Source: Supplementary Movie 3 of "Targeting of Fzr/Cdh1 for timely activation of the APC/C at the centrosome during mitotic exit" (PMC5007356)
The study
The authors work on Fzr (Cdh1), an activator of the ubiquitin ligase APC/C, in Drosophila. They ask how Fzr is localised at centrosomes and whether that matters, using wild-type and mutant versions of the centrosome component Spd2.

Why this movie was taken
It tests a wild-type Spd2 transgene, as the comparison for a version with mutated KEN-box and D-box motifs (Spd2-DK, filmed separately). It shows a live neuroblast (neural stem cell) from a third-instar larva that is spd2-null and carries RFP-tagged wild-type Spd2. Red is RFP-Spd2-WT; green is Tubulin-GFP, which labels microtubules and is used to follow mitosis. Single panel. The methods describe spinning-disk confocal imaging of single optical sections from slightly squashed tissue, ×100 lens. The printed clock (read as min:s) runs from -03:40 to 15:40, which over 59 frames is about 20 s per frame; the event at time zero is not stated for this movie. Scale bar 5 µm.

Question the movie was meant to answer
How does mitosis proceed in a neuroblast whose Spd2 is supplied by the RFP-tagged wild-type transgene, judged by the microtubules and the RFP-Spd2 signal?

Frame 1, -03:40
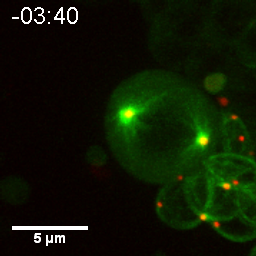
The large round cell is a larval neuroblast, a stem cell that normally divides asymmetrically into a new neuroblast and a small ganglion mother cell. Each centrosome is a centriole pair surrounded by pericentriolar material. Spd2 helps build that material, which recruits γ-tubulin and lets the centrosome nucleate many microtubules in mitosis. This cell has no endogenous Spd2, so the RFP-tagged wild-type protein is its only source. The movie asks whether that protein supports normal mitosis, as the baseline for Spd2-DK, whose KEN and D-box motifs, the type read by APC/C activators such as Fzr, are mutated.

The neuroblast is entering mitosis, probably in late prophase. Its two centrosomes have already separated to opposite sides of the nucleus, about 5 µm apart, and each holds compact RFP-Spd2 inside a bright Tubulin-GFP aster, so the transgenic protein reaches centrosomes that are active in nucleation. Microtubules curve around a dark central region that still excludes tubulin, suggesting the nuclear envelope remains a barrier; no spindle spans it. The aster farther from the small cells is brighter, which may reflect neuroblast polarity or just the optical section.

Most of the small neighbours, probably earlier progeny, look interphase: microtubules line their periphery and their Spd2 spots carry little or no aster. Two Spd2 spots among them, about 2.5 µm apart, do hold bright Tubulin-GFP foci, so at least one neighbour keeps centrosomes that nucleate.

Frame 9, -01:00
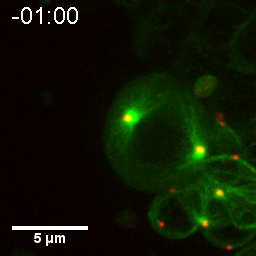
The neuroblast is still in prophase, holding two separated centrosomes against a nucleus that remains closed to tubulin. Over these 2 min 40 s the Tubulin-GFP-poor nuclear region stays dark and becomes more clearly outlined. Microtubules from both asters sweep around its edge rather than crossing it, which strengthens the earlier reading that the envelope is still a barrier.

The centrosomes stay about 5 µm apart, so separation was essentially complete before filming. Their axis tilts only a few degrees, perhaps through pulling by cortical or nuclear-envelope dynein, or simply tissue drift. Both keep compact RFP-Spd2 and strong asters, so the transgenic protein sustains mitotic nucleation at both future poles. The small offset between Spd2 and tubulin here may be movement between channel exposures, not Spd2 loss.

In the small neighbours, Spd2 spots shift along the cell edges or leave the optical section, while the peripheral microtubule arrays persist, consistent with mobile interphase centrioles.

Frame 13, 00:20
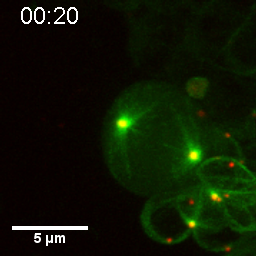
The neuroblast has gone through nuclear envelope breakdown, passing from prophase into prometaphase. Soluble Tubulin-GFP now fills the former nuclear region almost to the cytoplasmic level. The contrast fades over the last minute before clock zero and is essentially gone at zero, so zero probably marks envelope breakdown. The cause is probably Cdk1-driven disassembly of nuclear pores and lamina. In other Drosophila cells the envelope opens near the centrosomes first and membrane remnants persist around the spindle, but membranes are unlabelled here.

With the barrier gone, the asters change direction: fine microtubules from both centrosomes now point inward, where before they swept around the nucleus. They are probably beginning to search for kinetochores, though chromosomes are not visible and no spindle bridges the poles yet.

The centrosomes remain about 5 µm apart, and each RFP-Spd2 spot sits within its aster, supporting the earlier view that the offset was movement. Wild-type transgenic Spd2 therefore stays at active poles through mitotic entry. Most small neighbours stay interphase-like, but the two Spd2 spots with tubulin foci remain bright and about 2.3 µm apart.

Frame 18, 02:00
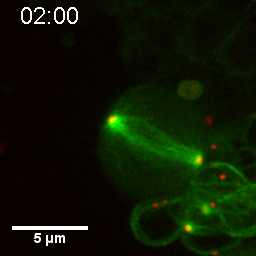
The neuroblast has built a bipolar spindle in under two minutes from envelope breakdown, and is in prometaphase, moving toward metaphase. Facing microtubules from the two asters meet across the former nuclear region at about 01:00, then consolidate into dense longitudinal bundles. These are probably kinetochore fibres plus antiparallel interpolar microtubules; the slender dim gap between them may hold chromosomes, which are unlabelled.

The poles move apart only once bridged, from about 5 to just over 6 µm. Kinesin-5 sliding of antiparallel microtubules or dynein pulling at the cortex could drive this; it is too early to be anaphase B. RFP-Spd2 remains at both poles, now at the outer tips of the converging bundles, so wild-type Spd2 supports rapid, focused assembly, although its signal has begun to fall, by about a fifth. The pole away from the small cells keeps the stronger aster, strengthening the polarity reading.

In an adjoining small cell, two Spd2 spots converge along the edge, fitting mobile interphase centrioles. The two tubulin-bearing centrosomes nearby also draw together, from about 2.3 to 1.6 µm.

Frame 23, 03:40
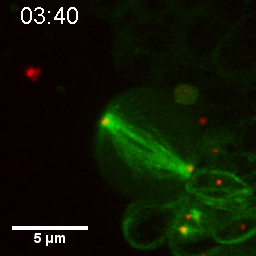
The neuroblast is maturing its spindle, probably completing chromosome attachment and alignment in late prometaphase or early metaphase. The spindle becomes denser while hardly changing length: by about 02:40 it resolves into several separate longitudinal bundles, and Tubulin-GFP across its middle then rises by nearly half at a fairly constant width of 1.6–1.7 µm, while the poles hold at about 6.4 µm. Kinetochore fibres probably gain microtubules through branching nucleation by augmin and γ-tubulin, although a shift in optical section could contribute. Steady length suggests that outward sliding and inward pulling or flux now balance. No anaphase separation is evident, as expected while the spindle checkpoint restrains APC/C-Fzy (Cdc20), but checkpoint state and chromosomes are unlabelled.

RFP-Spd2 stays at both spindle tips, so wild-type Spd2 supports a stable, focused spindle, but its signal falls to roughly 60% of the 00:20 level at the outer pole and under half at the inner one, and both asters dim. Spots in the small cells do not fall in step, so bleaching alone does not explain this; the poles may be shedding pericentriolar material or drifting from focus.

In the adjoining small cell, the paired Spd2 spots come almost into contact by 03:20 and then leave the section. The two tubulin-bearing centrosomes nearby close to about 1.2 µm.

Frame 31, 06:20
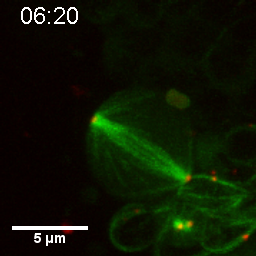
The neuroblast is slowly lengthening and slimming its spindle, moving through metaphase toward, or possibly just into, anaphase. The poles drift from about 6.4 to 7.3 µm apart with no sudden jump, so the steady length noted at 03:40 was only a brief plateau. The spindle tightens from about 1.6 to 1.3 µm wide by 05:40, consistent with alignment and with outward sliding or cortical dynein pulling slightly outpacing flux, although section changes also affect width.

By 06:20 both poles extend long, fine astral microtubules beneath the cortex, and the central bundle has lost about a quarter of its Tubulin-GFP since 06:00. Falling Cdk1 activity favours such a change at anaphase onset, but continuous bundles still span the centre and chromosomes are unlabelled, so I would not call anaphase yet.

RFP-Spd2 remains at both poles, but its signal has settled at a little over 40% of the 00:20 level at each: the outer pole has kept declining while the inner one has levelled off.

In a small cell nearby, the two Spd2 spots with bright tubulin foci move within about 0.6 µm of each other and rotate; these centrosomes nucleate actively but build no visible spindle.

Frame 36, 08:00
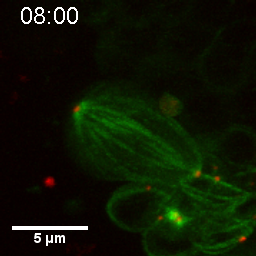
The neuroblast has entered anaphase, with onset probably between 06:20 and 06:40, about six and a half minutes after presumed envelope breakdown. The poles now separate steadily, from 7.3 to about 9.0 µm at roughly 1 µm per minute, well above their earlier drift, and the cell stretches from round to oval with them. Meanwhile the compact spindle dims and opens into separate long bundles, with tubulin at first concentrated near the poles. This fits kinetochore fibres shortening while interpolar microtubules slide apart (anaphase B), probably after APC/C-Fzy triggered securin and cyclin B destruction; chromatids remain unlabelled. No cleavage furrow is evident yet.

RFP-Spd2 persists at both poles at similar levels, only slightly below those at 06:20, so anaphase entry does not promptly strip it from centrosomes. Both asters weaken together and become nearly equal in tubulin, so at this stage they give little support to a polarity difference.

In the nearby small cell, the two active centrosomes separate briefly to about 1.2 µm, then come together again without forming a clear bipolar spindle.

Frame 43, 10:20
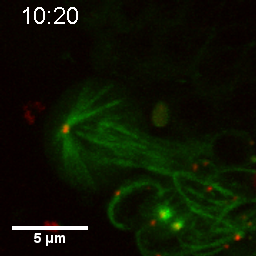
The neuroblast has moved from anaphase into cytokinesis, and its division is clearly asymmetric. From about 09:00 the cortex draws in nearer the inner pole, leaving a broad outer lobe, the future neuroblast, and a neck about 2 µm wide toward the presumptive ganglion mother cell. A RhoA-driven actomyosin ring, cued by cortical polarity and the central spindle, probably does this.

Pole separation levels off near 9 µm, so most elongation was over by 08:00. Interpolar bundles are drawn together through the neck, while their outer ends pull clear of the pole. The dim gap left there may hold the chromatids or re-forming nucleus. The outer aster spreads into a wide fan, fitting low Cdk1 activity.

The two centrosomes now diverge. At the outer pole RFP-Spd2 rises by about two-thirds from 08:00 and forms an elongated, at times two-lobed spot. The inner centrosome can be followed beside a dimmer neighbouring spot; its Spd2 falls by about half and its aster almost vanishes. This fits polarity-dependent retention of pericentriolar material, but the inner centrosome may also be leaving focus.

In the nearby small cell, the two active centrosomes separate to about 1.2 µm.

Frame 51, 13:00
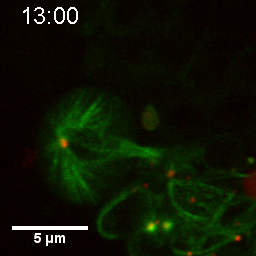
The neuroblast is in late cytokinesis. The furrow has squeezed the central spindle through a closing neck, and the larger daughter is rounding up. Its interpolar bundles gather into a cone ending in one dense strand, narrowing at the neck to about 0.8 µm by 13:00. This fits ring closure, with PRC1-family (Feo) and kinesin crosslinkers compacting antiparallel microtubules toward a midbody, although neither ring nor abscission is visible. The bundles nearer the outer pole thin and splay around a dim region that probably holds the re-forming nucleus.

The outer aster becomes denser and wider, and its RFP-Spd2 holds its raised level. Fzr takes over APC/C activation around mitotic exit and limits Spd2 levels in interphase neuroblasts (PMC10074082), but no loss from this centrosome is visible yet. The centrosome from the inner pole moves about 1.6 µm toward the neck; followed continuously, it is probably the ganglion mother cell's. Its Spd2 recovers by roughly 70% from its 10:20 low, and by 12:40 a few short microtubules emerge from it, so it was not lost, though refocusing could add to the recovery.

In the nearby small cell, the active centrosomes reach about 1.6 µm apart, then come back within 1 µm by 12:40.

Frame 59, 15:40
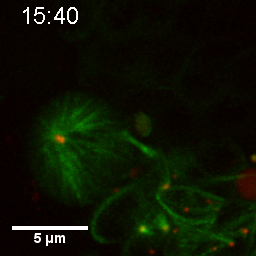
The neuroblast is finishing cytokinesis as its central spindle condenses into a midbody-like rod. By about 14:00 to 14:40 the splayed bundles linking it to the outer pole have largely disappeared, leaving a thin, dense Tubulin-GFP strand under 3 µm long, probably crosslinked antiparallel microtubules squeezed by the closing ring. Abscission is not evident.

The larger daughter, the renewed neuroblast, has a more evenly radial aster. Fine microtubules now cross the formerly dim region, so my placement of the nucleus there is less secure. Its RFP-Spd2, elongated since anaphase, opens into two touching spots about 0.3 µm apart, clearest from 14:40. This probably reflects the final steps of centriole disengagement; in other neuroblasts the two centrioles change orientation in telophase and move apart at its end (PMC7433902). Spd2 shows no obvious loss here through the end of filming, so the wild-type transgene has supported an asymmetric division into late cytokinesis.

The presumptive ganglion mother cell's centrosome keeps about 40% of the Spd2 signal of the neuroblast's and gathers more tubulin. At 15:40 a curved microtubule bundle joins it to the midbody region, strengthening its assignment. The nearby small cell's active centrosomes reopen to about 1.5 µm, still without a spindle.

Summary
This spd2-null neuroblast divides asymmetrically, as far as late cytokinesis, with RFP-Spd2-WT as its only Spd2. In prophase (-03:40), two separated centrosomes carry Spd2 and strong asters against a nucleus that excludes tubulin. Tubulin-GFP floods the nuclear region around 00:00, probably marking envelope breakdown, and by 00:20 microtubules turn inward. Facing arrays meet near 01:00, form bipolar bundles by 02:00 and become denser by 03:40. The spindle then slims and lengthens to about 7.3 µm by 06:20. Anaphase probably begins between 06:20 and 06:40, about six and a half minutes after presumed breakdown. The poles reach 9 µm by 08:00, fitting interpolar sliding, probably after APC/C-Fzy activation. The furrow ingresses from about 09:00 beside the inner pole, separating a large renewed neuroblast from a small presumptive ganglion mother cell. The central spindle narrows to a midbody-like strand by 15:40. Abscission is not seen.

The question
The movie answers clearly, for this one cell, that mitosis can proceed with wild-type transgenic Spd2: active centrosomes (-03:40), breakdown (00:20), a focused bipolar spindle (02:00–06:20), anaphase (08:00), furrowing (10:20) and a midbody-like strand (15:40), with no spindle collapse. No delay is evident: single cells in the Spd2-DK movie and in the paper's GFP-Fzr movie open their spindles about 07:20–07:40 after the same landmark. RFP-Spd2 marks both poles throughout, but not at a constant level. It falls to a little over 40% of its 00:20 level at both poles by 06:20; the outer pole then recovers to about two-thirds, while the inner one drops further before partly recovering. A fall before anaphase also occurs in the Spd2-DK cell, so it probably does not need the mutated motifs. These values are approximate, because a single optical section, focus changes, early saturation and bleaching limit them. Chromosomes and Fzr are unlabelled, so segregation accuracy and Fzr recruitment are untested.

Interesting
First, the two centrosomes are similar through early anaphase, then diverge: by 10:20 the neuroblast's has regained Spd2 and spread a wide aster, while the inner one has lost half its Spd2 and almost all its aster. The inner one partly recovers from about 12:00, reaching about 40% of the neuroblast's Spd2 signal at 15:40. In other neuroblasts, including ones rescued with wild-type Spd2, one apical centrosome stays active into interphase (PMC10074082). I am moderately confident that asymmetry begins here, given the single section. Z-stacks with γ-tubulin and a polarity marker would test it.

Second, Spd2 in the neuroblast is elongated from about 08:40, rotates, and opens into two touching spots by 14:40, possibly centriole disengagement beginning within minutes of anaphase. Confidence is moderate, since rotation could reveal an existing pair. Super-resolution imaging with centriole markers such as Asl would test it, and Fzr depletion would show whether timing depends on APC/C-Fzr.

Third, small neighbours hold two active centrosomes that start about 2.5 µm apart (-03:40), approach to within 1 µm by about 05:00, then repeatedly part, to no more than about 1.6 µm, and approach again without a visible spindle. They could belong to a ganglion mother cell in slow prophase, reflect failed separation, or mark a spindle seen nearly end-on. Confidence in the cause, and in their sharing one cell at the start, is low. Longer Z-stacks with histone and envelope markers, compared with non-mutant tissue, would distinguish these.

